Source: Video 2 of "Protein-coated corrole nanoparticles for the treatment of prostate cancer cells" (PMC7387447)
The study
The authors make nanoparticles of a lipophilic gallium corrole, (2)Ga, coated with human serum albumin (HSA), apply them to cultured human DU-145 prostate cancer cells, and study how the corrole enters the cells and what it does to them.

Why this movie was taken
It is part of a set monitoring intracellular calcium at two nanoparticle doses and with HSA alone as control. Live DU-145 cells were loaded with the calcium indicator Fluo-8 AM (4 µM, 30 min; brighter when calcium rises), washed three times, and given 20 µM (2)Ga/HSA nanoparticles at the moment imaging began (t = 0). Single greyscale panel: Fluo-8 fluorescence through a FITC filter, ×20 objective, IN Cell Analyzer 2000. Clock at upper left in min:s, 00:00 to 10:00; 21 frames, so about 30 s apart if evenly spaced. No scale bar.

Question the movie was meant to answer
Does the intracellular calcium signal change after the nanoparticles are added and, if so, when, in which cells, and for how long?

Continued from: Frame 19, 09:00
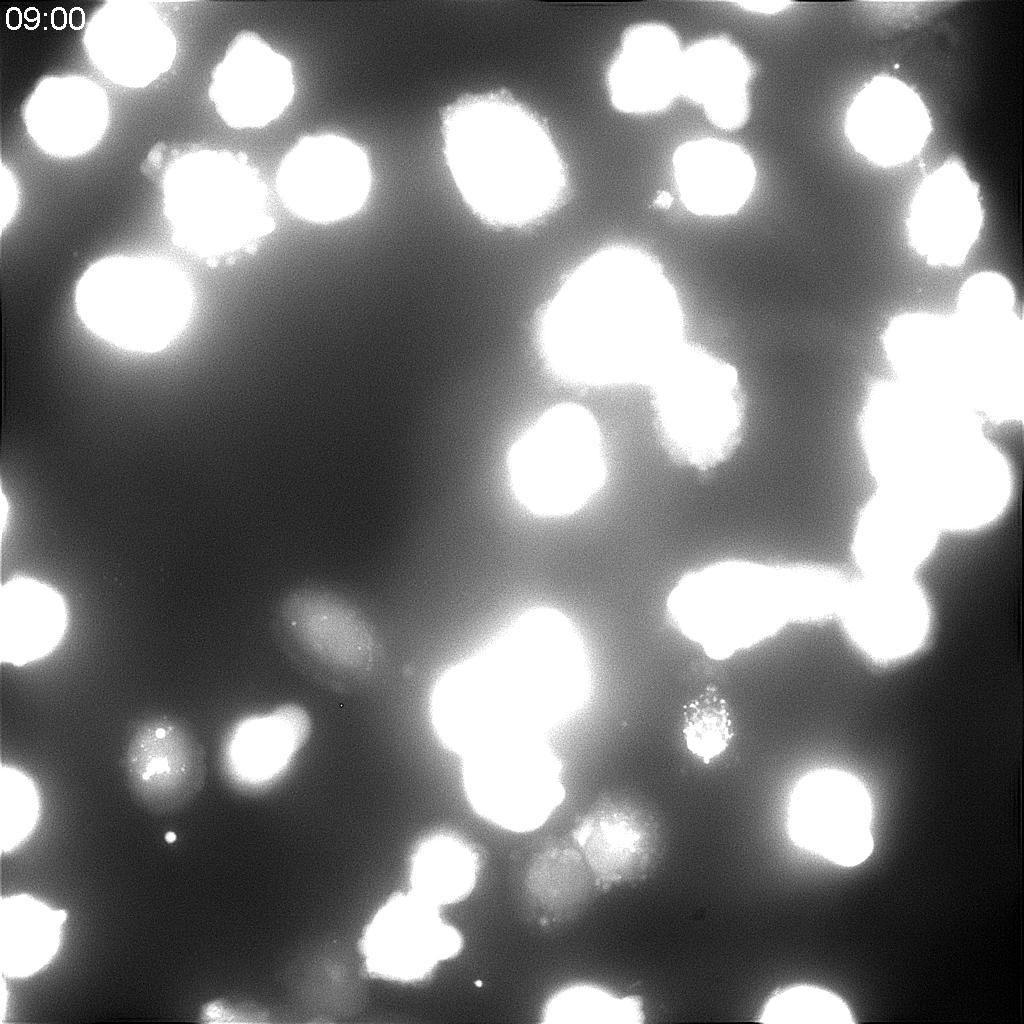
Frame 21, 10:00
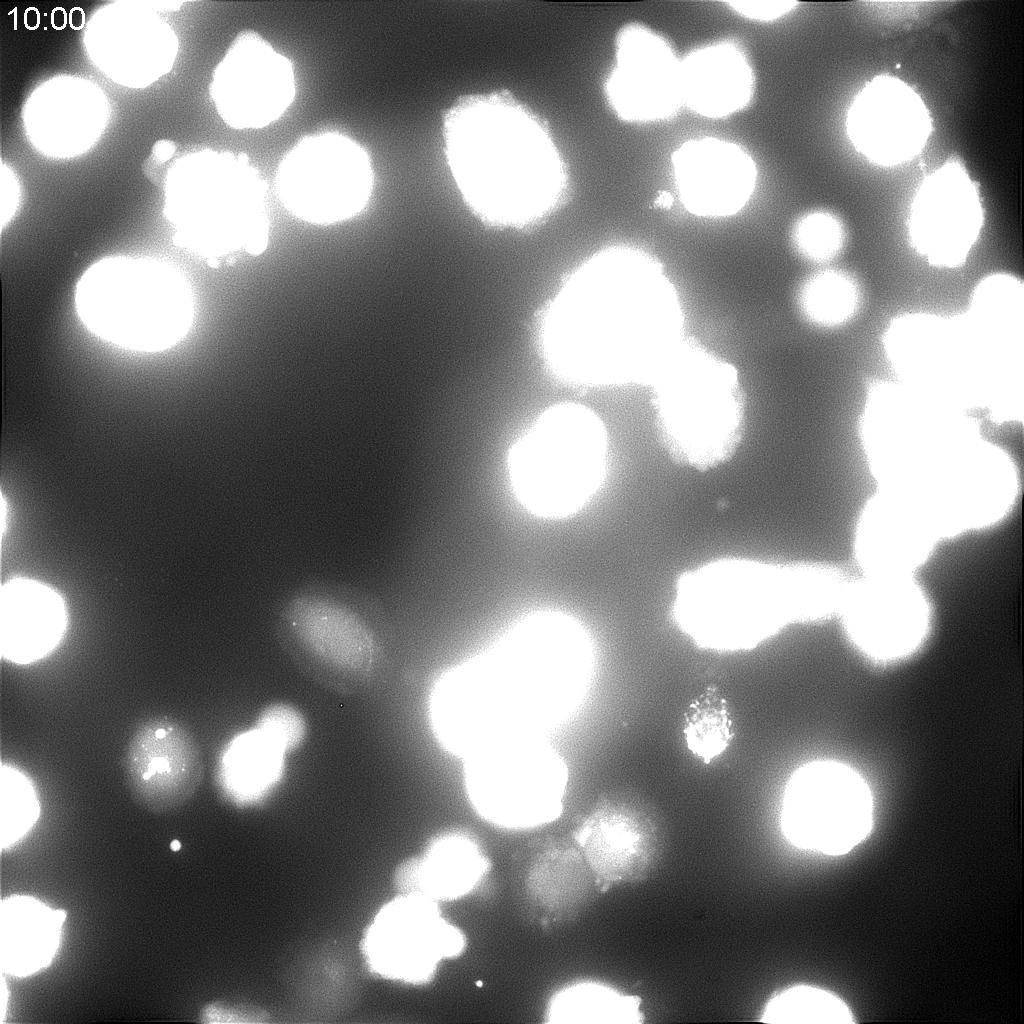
The DU-145 cells end the ten minutes with Fluo-8 still high, yet many cortices remain active. The lower-right cell's large bulge shrinks by 09:30 and is nearly absorbed by 10:00, and the bleb beneath the elongated arm also retracts, so actomyosin can probably still pull blebs back. The bulge on the central cell and the sphere on the right-hand cluster persist beyond two minutes, so repair may be slower or absent there. Other cells keep deforming: the small lower-left cell's dimmer protrusion becomes a constricted lobe, a cell above the lower clump grows a faint lobe, and the upper-left blebs enlarge.

Two bright, rounded bodies enter the gap beside the right-hand cluster, one blurred at 09:30 and both sharper by 10:00. They are probably floating cells or large cell fragments settling into focus, rather than new responders.

The leaking cell stays drained, and no second collapse is clear. Saturated cells show no recovery, so the rise is widespread and sustained, with rare lysis so far. Cells given albumin alone show no comparable rise and fade over ten minutes, which points to the corrole-loaded particles. Light acting on the corrole could still contribute.

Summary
Resting DU-145 cells keep cytosolic calcium low by pumping it out and into the ER; Fluo-8 brightens when entry or store release outpaces those pumps. At 00:00 the cells differed in baseline, partly through thickness and dye loading. By 01:30 the spindle-shaped cell and a few others had risen. The rise steepened from 01:30, swept most of the population between 02:00 and 03:00, and had reached nearly all cells by 04:00, each with its own delay. Most then stayed saturated to 10:00 without visible recovery.

Cell shape changed with and after the calcium rise. One knobbly cell rounded up by 02:30, small blebs were visible by 03:30, a pointed margin retracted by 04:30, and larger smooth bulges followed from 07:30. Calcium probably drives this through myosin contraction or weakened membrane–cortex links. Some blebs were absorbed, so those cells could still remodel their cortex, while others persisted. The tapered spindle cell, an early responder, lost most of its dye between 06:30 and 07:30, probably through membrane failure. A few dim cells stayed unsaturated, yet rose to about three times their own start, part of it haze.

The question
Largely answered for timing and breadth. Fluo-8 rises after addition: in a subset by 01:30, in most cells by 02:30, and in nearly all by 04:00. It stays high through 10:00, except in the cell that drained by 07:30. Dim cells fade by up to a fifth after 04:30, as cells do in the albumin-only movie, so this is not evidence of recovery. Peak size, partial recovery and true duration are unknown, because saturation hides them.

The albumin-only movie shows no comparable rise, and the companion movie with the same caption, presumably 2 µM, shows only a slow increase of about a fifth by 10:00. Both support a dose-dependent corrole effect and the 20 µM assignment. Related work with a transferrin-coated gallium corrole describes release into the plasma membrane and calcium influx within minutes [PMC9841519]. Illumination is a caution: in the study's phototoxicity movie, the same field as the low-dose movie surges within 30 seconds of the start. The light protocol was not available here, so light acting on the corrole could contribute. This movie cannot separate entry from store release.

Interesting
First, touching cells responded at different times: at 02:30 the oval cell was saturated while the thin arm against it lagged, and a spread cell of the right-hand cluster outran its pointed neighbour. This suggests individual thresholds or particle uptake rather than a junctional wave. Confidence is moderate. Image faster at lower exposure while tracking corrole fluorescence, with apyrase to remove released ATP, and vary the light dose, including cells kept dark until a late time point.

Second, the spindle cell drained while keeping bright puncta, and its neighbours stayed saturated. Early calcium overload may hasten membrane failure, but this is one cell. I am fairly confident of dye loss, and unsure of its cause. Add propidium iodide and a lysosomal marker, and repeat in calcium-free medium.

Third, large blebs formed and some retracted while Fluo-8 stayed saturated, as in the lower-right cell between 06:00 and 10:00. In other cancer cells calcium rises in expanding blebs and falls as the cortex reassembles [PMC7817837], so retraction under apparent overload is unexpected; saturation could hide local falls. I am confident of the shape changes, less so of the mechanism. Image labelled actin and membrane with BAPTA, or with myosin, ROCK or calpain inhibitors.

